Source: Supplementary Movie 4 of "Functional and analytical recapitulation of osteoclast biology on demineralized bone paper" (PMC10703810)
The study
The authors prepare demineralized bone paper (DBP), a 20 µm thick slice of bovine compact bone with its mineral and cells removed, leaving the collagen matrix. They use it as a culture surface for mouse bone cells and compare it with existing surfaces such as tissue culture plastic (TCP).

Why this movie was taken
It follows cocultures under chemical stimulation. Osteoblasts from DsRed mice (red) were grown for about 1 week in osteogenic medium, then bone marrow monocytes, which are osteoclast precursors, from eGFP mice (green) were added with vitamin D3 and prostaglandin E2 (VD3/PGE2). Left panel: TCP. Right panel: DBP. Live widefield fluorescence, 10x objective, inside a CO2 incubator. The printed clock runs from 0.0 to 63.0 hours, probably one image about every 0.5 h; it is not stated whether 0.0 is the moment stimulation began. Scale bars 200 µm.

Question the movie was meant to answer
How do the green and red cells look and behave over time under VD3/PGE2 stimulation, and does this depend on the substrate?

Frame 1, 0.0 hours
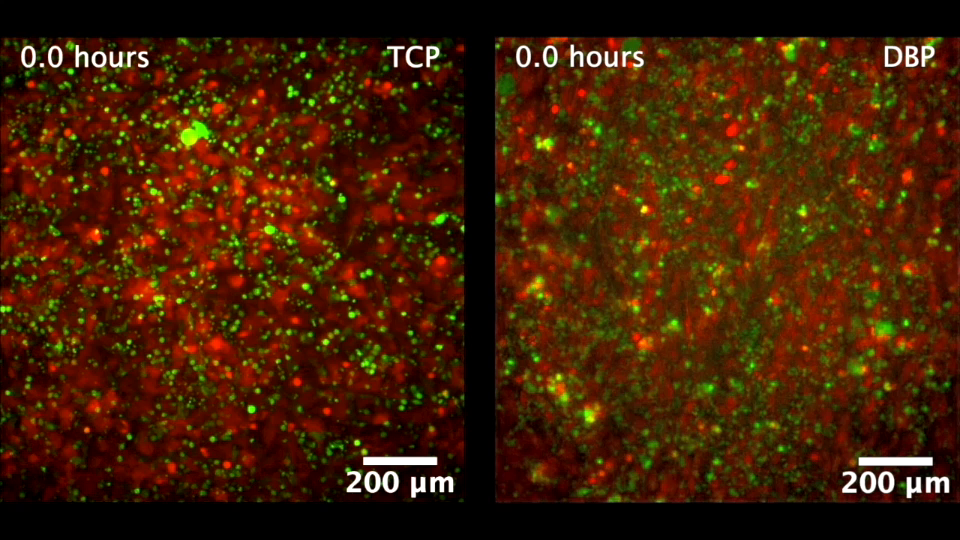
This coculture rebuilds the cell partnership that controls bone remodeling. Osteoblasts make collagen matrix and also instruct monocytes to become osteoclasts, the cells that resorb bone. From other work, VD3 and PGE2 act largely through the osteoblasts, which raise RANKL (PMC6100296) and lower its decoy, osteoprotegerin. RANKL, with osteoblast-derived M-CSF, then drives monocytes to differentiate and fuse into multinucleated osteoclasts. The experiment asks whether a bone-derived collagen surface changes this exchange compared with plastic.

At present the monocytes look like undifferentiated, mostly single precursors. On TCP, the eGFP cells are small and round, roughly 10–20 µm across, and scattered singly or in loose groups over a nearly continuous layer of broad, irregularly oriented DsRed osteoblasts. The one much larger eGFP body there is two abutting bodies, one round and about 45 µm wide, the other pointed. Each could be a clump or an already enlarged cell.

On DBP, some osteoblasts look narrower and hint at a shared orientation, perhaps guided by the collagen's lamellar texture, although the alignment is still weak. The monocytes are also small and dispersed, with brighter clusters toward the edges, where overlapping signals probably mean stacked cells rather than fusion. Haze from out-of-focus cells makes monocyte shape and number harder to compare with TCP. Neither surface shows clear widespread osteoclast formation yet.

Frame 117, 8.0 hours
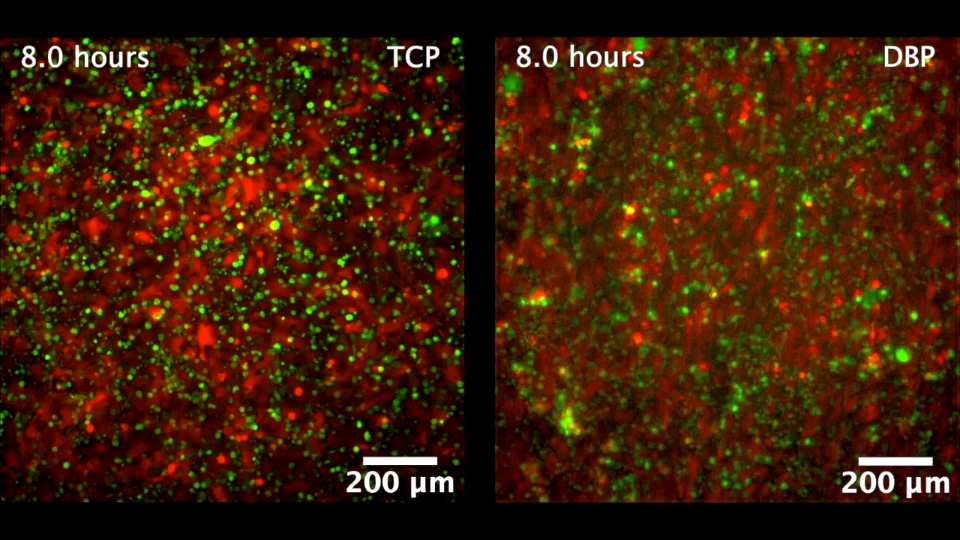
The coculture still seems to be in the preparatory phase. VD3/PGE2 must first change osteoblast gene expression before RANKL can act on the precursors, and in other cocultures fusion usually takes days. Accordingly, most eGFP monocytes on both surfaces remain small, rounded and separate, although they shift position and regroup.

On TCP, the two abutting large eGFP bodies nearly part at 2 hours, press together again at 2.5–3 and are clearly separate by 3.5, so they were touching, not fused. The rounder one then shifts roughly 80 µm between 4 and 4.5 hours, faster than anything around it, and is gone by 5 hours, with only a ragged eGFP cluster near its last position; it was probably loosely attached and detached or broke up. The other stays, drawn out with tapered ends, which suggests an adherent, motile cell.

On DBP, neighbouring monocyte clusters near one edge gather, loosen and regather, suggesting reversible contact. Many monocytes look slightly larger and more distinct, but they may simply have settled into focus. The DsRed osteoblasts persist on both surfaces, still more aligned on DBP.

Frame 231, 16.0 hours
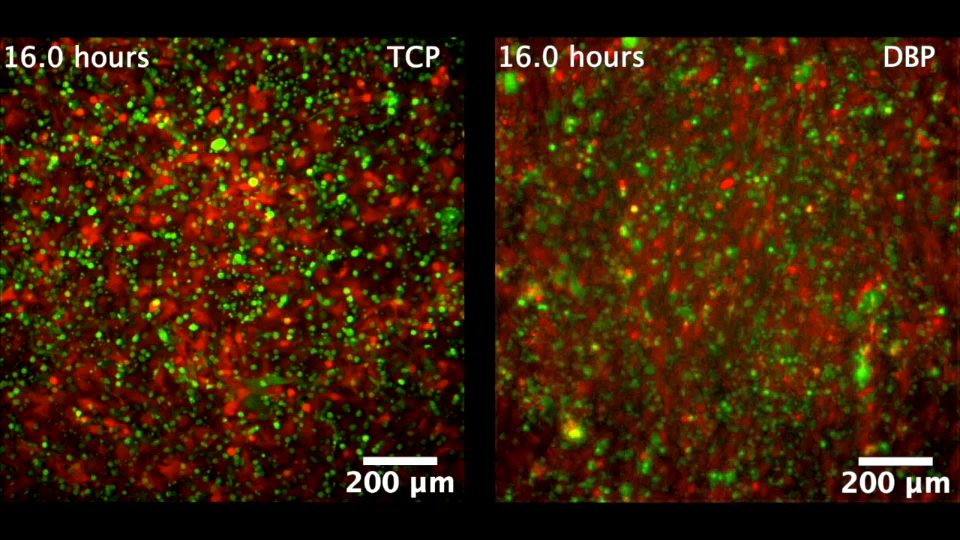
A few eGFP cells on both surfaces now look larger and more spread, perhaps early steps toward osteoclasts, while most monocytes remain small, round and separate. RANKL signalling may be making some precursors adhesive and fusion-competent, but spread macrophages or tight clumps could look the same, and without a nuclear marker fusion cannot be confirmed.

On TCP, irregular monocyte groups persist for hours near the middle and upper part of the layer, a more lasting association than the earlier brief contacts. A body at one side broadens and dims, as a flattening cell would, and a faint eGFP patch, roughly 100 µm wide, is visible lower in the layer by 16 hours. The large tapered cell rounds up by 10.5 hours and becomes oval again by 16, so its earlier spread shape was not stable.

On DBP, a large round eGFP body moves inward from about 13 hours without getting nearer to a spread neighbour some 190 µm away. It stays compact until 15.5 hours and is drawn out along the osteoblasts' axis only at 16, beside a mixed eGFP/DsRed cluster. It may be crawling along aligned cells or collagen, or overlapping that cluster.

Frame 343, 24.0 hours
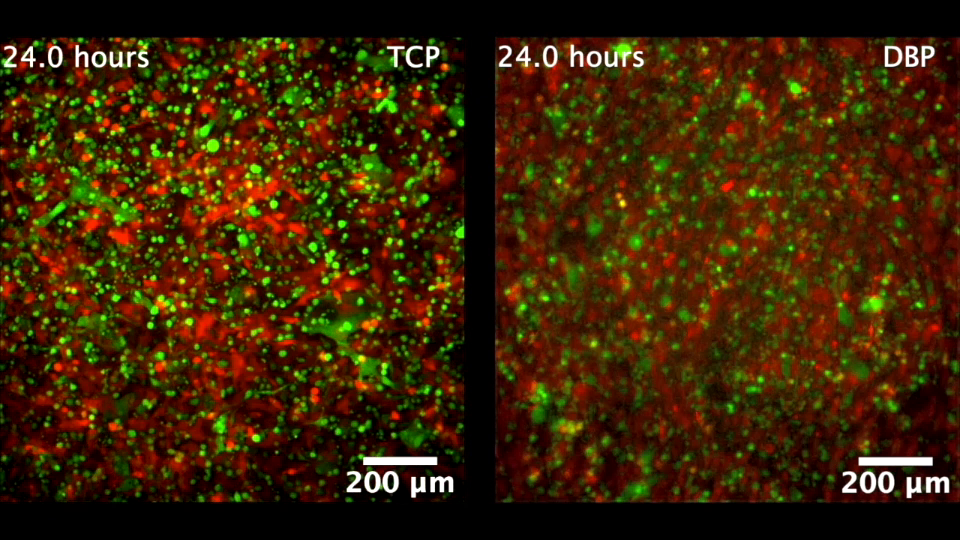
Differentiation appears to have sped up on TCP, where the first broad, flattened eGFP cells stand out among monocytes that mostly remain small and round. Their thin bodies and arms are consistent with young osteoclasts, presumably responding to osteoblast RANKL, although large macrophages or overlapping cells remain possible without nuclear or osteoclast markers.

Two neighbouring patches low in the TCP layer at 18.5 hours look like one by 20, a candidate fusion; by 24 the area holds lobes joined by narrow extensions, so it may instead be cells touching or overlapping. Another large cell enters from one side by 21 hours, moves inward and spreads into arms spanning roughly 200 µm, so enlarged cells are motile and may meet more precursors this way. The old compact body merely becomes rounder.

On DBP, some eGFP bodies look larger, but haze hides their edges and no comparable spread cell is clear. The elongated body there is compact again by 17 hours, so that stretch was transient.

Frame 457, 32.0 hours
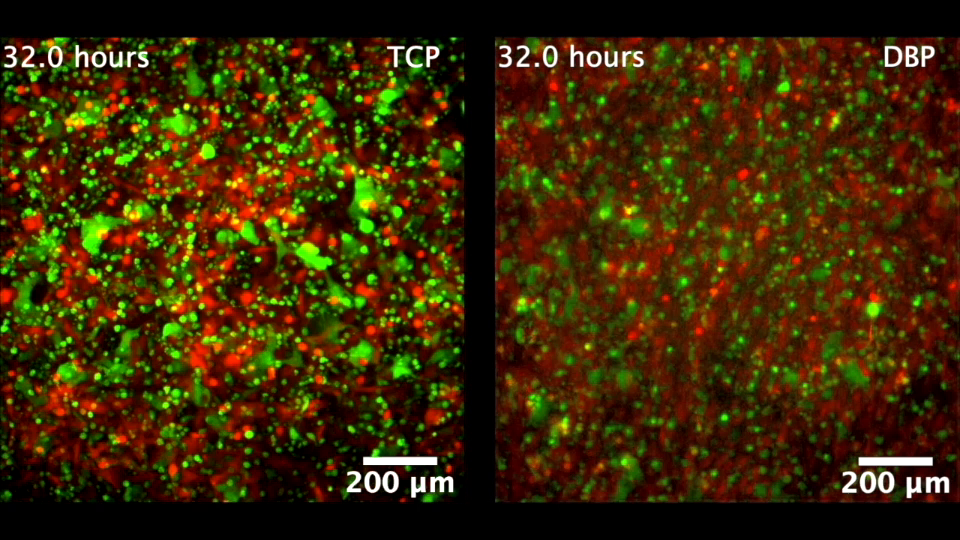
Osteoclast-like differentiation is advancing on TCP, where broad or lobed eGFP cells now cover about 7% of the layer against 2% at 24 hours, although small, round monocytes still predominate. The large cells keep remodelling their shape. Near the centre, a wide lobed form at 28 hours comes apart by 29–29.5 into a bright, compact body and a thin, curved cell, so it was probably two overlapping cells, or one cell dividing its cytoplasm. The compact body's brightness fits contraction and greater thickness rather than more eGFP, and it lengthens by 32. This cycling fits motile young osteoclasts, but large macrophages are not excluded and no fusion can be confirmed.

Dark gaps in the DsRed layer lie beside some of these cells. One opens by 27 hours where a broad eGFP cell had just lain, and osteoblast signal returns there over the next three to four hours. The large cells may be pushing osteoblasts aside, or osteoblasts may retract on contact, as they do from osteoclasts through Semaphorin 4D (PMC5482063); osteoblast death is another possibility.

On DBP, some eGFP bodies form broader, dim patches, but shape changes look subtler. Haze prevents concluding that differentiation itself is slower there.

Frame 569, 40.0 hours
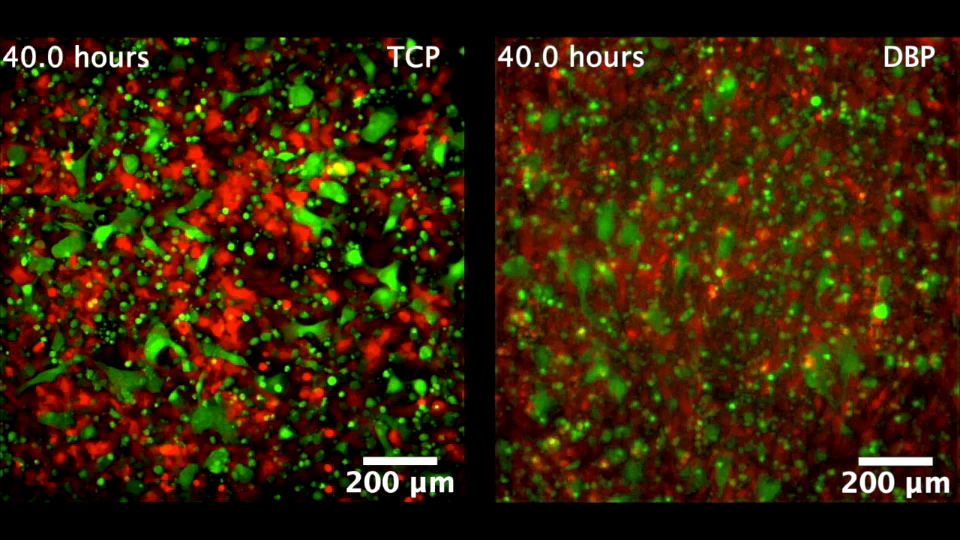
Enlarged eGFP cells are prominent on both surfaces by 40 hours, as expected if RANKL signalling is still enlarging precursors, but on TCP the record breaks just before that. Until 39.5 hours small round monocytes crowd the TCP layer, and the large cells are mostly pulling in and brightening, with their summed area slipping from about 7 to 5% of the layer. In the single step to 40 hours, roughly a quarter of the small round cells disappear, dark gaps in the DsRed layer jump from 3 to 14%, and no large eGFP cell can be matched to one half an hour earlier. The osteoblasts still match, but only about as well as after five or six ordinary hours, so this is probably the same site after an interruption, with a medium change, refocusing and perhaps unrecorded time. DBP continues unbroken. The thin, armed eGFP cells at 40 hours are therefore real, but how they formed was not recorded.

Before that, one large TCP cell beside a gap pulls into a compact body trailing a thin tail by 33.5 hours, then becomes lobed and bar-shaped by 38.5, again a motile cell. Its neighbour's mixed eGFP/DsRed signal resolves by 37 hours into adjacent bodies, suggesting overlap rather than fusion or engulfment.

On DBP, broad dim eGFP patches emerge from 36–38.5 hours, and by 40 one cell has a tapered tail, weakening any impression that differentiation is absent there.

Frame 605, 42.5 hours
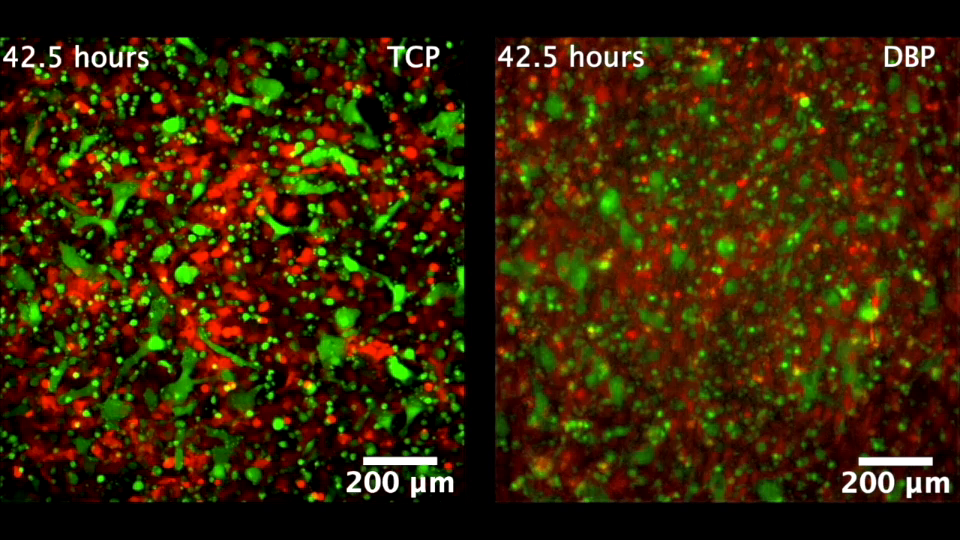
The largest eGFP cells on TCP are now actively crawling and probing one another, with their shapes turning over within half an hour. This suggests rapid actin remodelling, and it could bring fusion partners together. One cell beside a gap draws out a tail by 40.5 hours and becomes two lobes on a thin bridge by 42, a bridge that has thinned further by 42.5. Bridged compartments like this precede fission in other osteoclast cultures (PMC3349023), though two linked cells would look the same. Lower down, an armed cell flattens into a broad fan by 41.5 hours and meets a compact neighbour, but their outlines stay distinct. Two other cells repeatedly link through a thin process while their bodies remain apart, so these are contacts, not demonstrated fusions.

A mixed eGFP/DsRed patch disappears by 41.5 hours, again favouring overlap over engulfment. Small round monocytes remain numerous but do not regain their earlier number, rising by less than a tenth since 40 hours, which is consistent with many having been lost or washed away at the interruption.

On DBP, broad cells persist and change more subtly: one becomes more compact, while the tailed cell loses its clear tail. Haze could hide fine processes there.

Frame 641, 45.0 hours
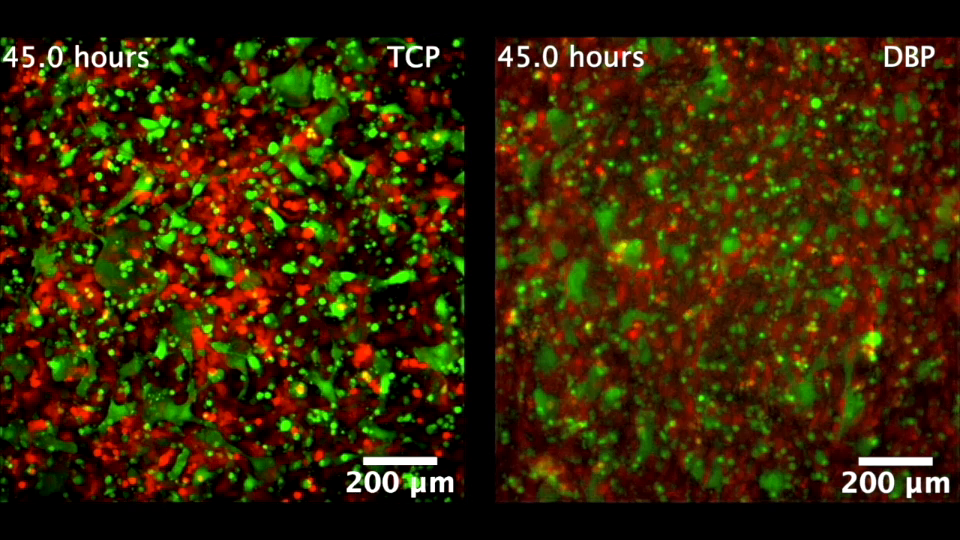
The first thin, flat sheet forms on TCP, and it is the best fusion candidate so far. Left of centre, an arched, armed eGFP cell lays one leg over a dim, broad neighbour at 43.5 hours and flattens onto it by 44.5; by 45 the two lobes share one continuous margin, about 150 by 210 µm. Thinning of both bodies into one sheet is what membrane fusion and joint spreading would produce, but without nuclei one cell spreading over another is not excluded.

Elsewhere contact ends differently. The two-lobed cell beside the gap has only a faint thread between its halves at 43.5 hours and two separate bodies by 44, either a fission or two linked cells parting. The linked pair keeps its bodies apart, even as one stretches toward the other by 45 hours. Below them, a compact cell and its broad neighbour pull apart by 43.5 hours; the broad cell extends an arm back at 44 and retracts it by 45. Many small round monocytes remain, so differentiation is uneven.

On DBP, one large cell elongates along the osteoblasts' axis, probably guided by them or by the collagen. A mixed eGFP/DsRed patch appears beside another from 44 hours and broadens; this could be overlap or uptake of DsRed debris.

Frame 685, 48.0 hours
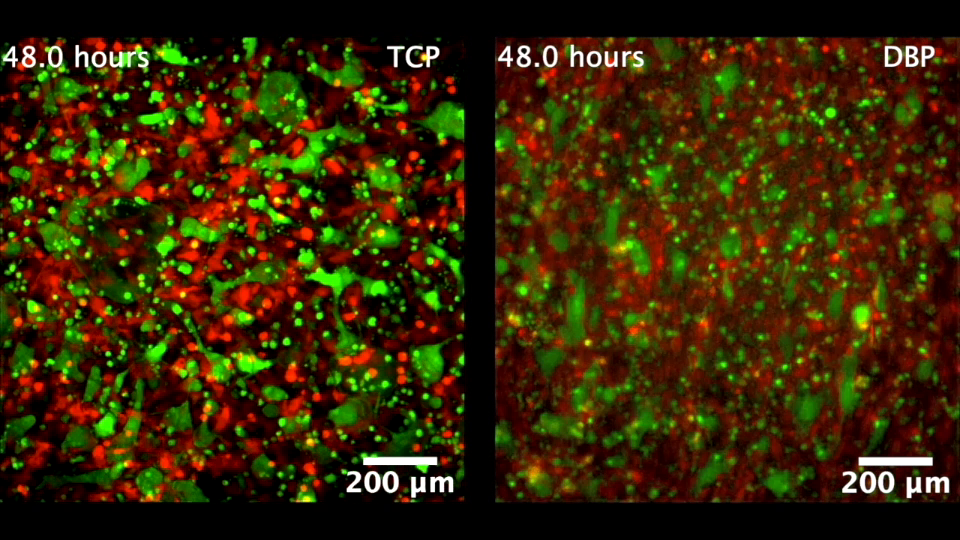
The enlarged monocyte-derived cells on TCP are shifting from crawling, armed shapes toward flat, rounded ones, as maturing osteoclasts often do when their actin reorganizes into a peripheral adhesion belt, though actin is unlabelled here. The two-lobed sheet left of centre leads: the boundary between its lobes is lost by 46 hours, and it thins and widens into one rounded sheet about 280 µm across by 48, with a fine continuous margin. Its failure to come apart again strengthens it as a fusion product. Near the top, one broad cell settles by 46–48 hours into a disc roughly 130 µm wide. To the right of centre, two compact cells flatten into dimmer, rounded sheets between 46.5 and 48 hours, so their lost brightness probably means thinning.

Right of centre, neighbouring bodies become one lobed cell by 46 hours that keeps a long arm and stays continuous through 48, another fusion candidate, though unseen nuclei leave overlap possible. Higher up, two armed cells connect only at 48 hours.

On DBP, several large cells become narrower along the osteoblast axis, consistent with guidance. Both mixed patches shrink, favouring overlap over uptake.

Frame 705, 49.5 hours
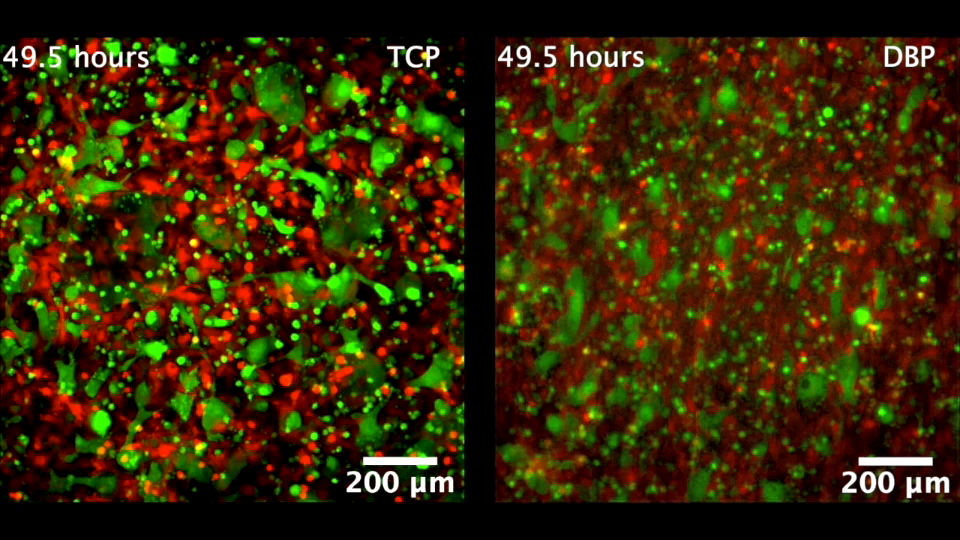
The enlarged TCP cells are now separating from some partners while forming broader sheets, so contact still leads to mixed outcomes. The lobed cell right of centre, which I called a fusion candidate, sheds its right-hand body by 49 hours as its long arm thins out of view; those parts were probably touching cells. Its remaining body then flattens and becomes continuous with a dim neighbour, spanning roughly 200 µm by 49.5 hours. Above it, a small armed cell and a broad one stay distinct through 49 hours, then give way to one dim, rounded sheet about 175 µm wide. Both are new fusion candidates, but one cell spreading over another would look similar without nuclei.

Left of centre, the largest sheet persists, now near 300 µm across and so thin that DsRed osteoblasts show through it. A smaller, mixed-signal disc lies at its right. The armed pair near the top has parted by 48.5 hours, whereas the disc beside them persists, suggesting a more stable, flattened state, perhaps a maturing osteoclast.

On DBP, broad cells change only modestly, and one remains elongated along the osteoblast axis.

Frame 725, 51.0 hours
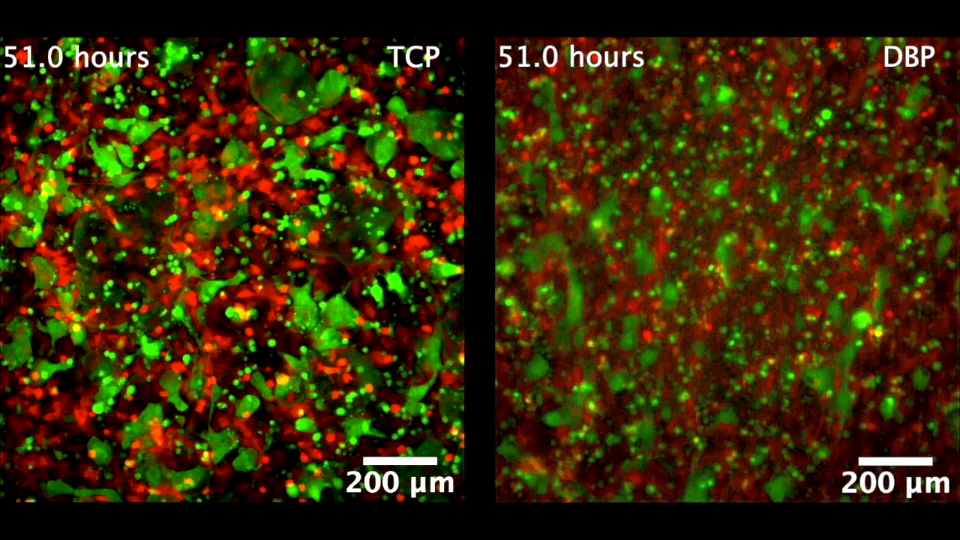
Some enlarged cells on TCP are now spreading into very thin, rounded sheets, the shape most like mature osteoclasts, while others keep crawling. The largest, left of centre, extends to roughly 300 by 400 µm by 51 hours with a faint margin, and the mixed-signal disc beside it gains a clear outline. The disc near the top widens from roughly 130 to 180 µm by 51 hours, with a dim interior and a clearer margin. The dim sheet right of centre persists and broadens from about 175 to 230 µm, strengthening it as a fusion candidate. A peripheral adhesion belt probably holds such cells flat, but growth could be spreading alone, because no partner visibly merges in this interval and nuclei are unseen.

The 200 µm lobed body below that sheet was probably not fused, as I suggested: it resolves into two rounded lobes at 50 hours, gains a third body at 50.5, and appears as a cluster of angular, separate cells by 51.

On DBP, one cell stays elongated along the osteoblast axis and others change modestly; no comparably thin sheet is visible, though haze could hide one.

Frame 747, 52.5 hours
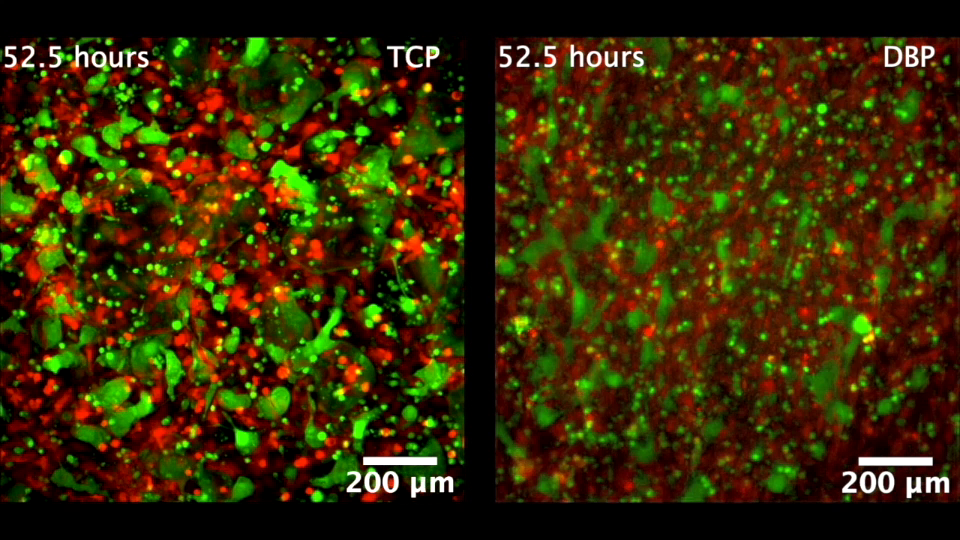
The enlarged monocyte-derived cells are dividing between two states, with some flattening into adherent sheets while others stay contractile and motile. Just below the thin TCP sheet right of centre, two angular neighbours diverge by 51.5 hours: one dims and flattens into a disc roughly 120 µm wide, while the other contracts into a bright, elongated body that still touches it at 52.5. Beneath them, another rounded sheet, about 180 µm wide, becomes clearly outlined, with DsRed bodies visible within its boundary, probably osteoblasts above or below it. The large sheet also persists. Left of centre, the mixed-signal disc widens to about 200 µm by 52 hours and meets the largest sheet, leaving a notch between them, so they abut or overlap rather than merge. Such stable, rounded margins fit maturing osteoclasts, though nuclei remain unseen.

Near the upper edge of the right-hand sheet, an armed cell broadens by 51.5 hours, then appears as a ragged, bright body by 52, so spreading is not a one-way step.

On DBP, remodelling is no longer merely modest: neighbouring cells near one side extend and appear joined in a branched shape over 200 µm long by 52 hours, a contact or fusion candidate that haze cannot resolve.

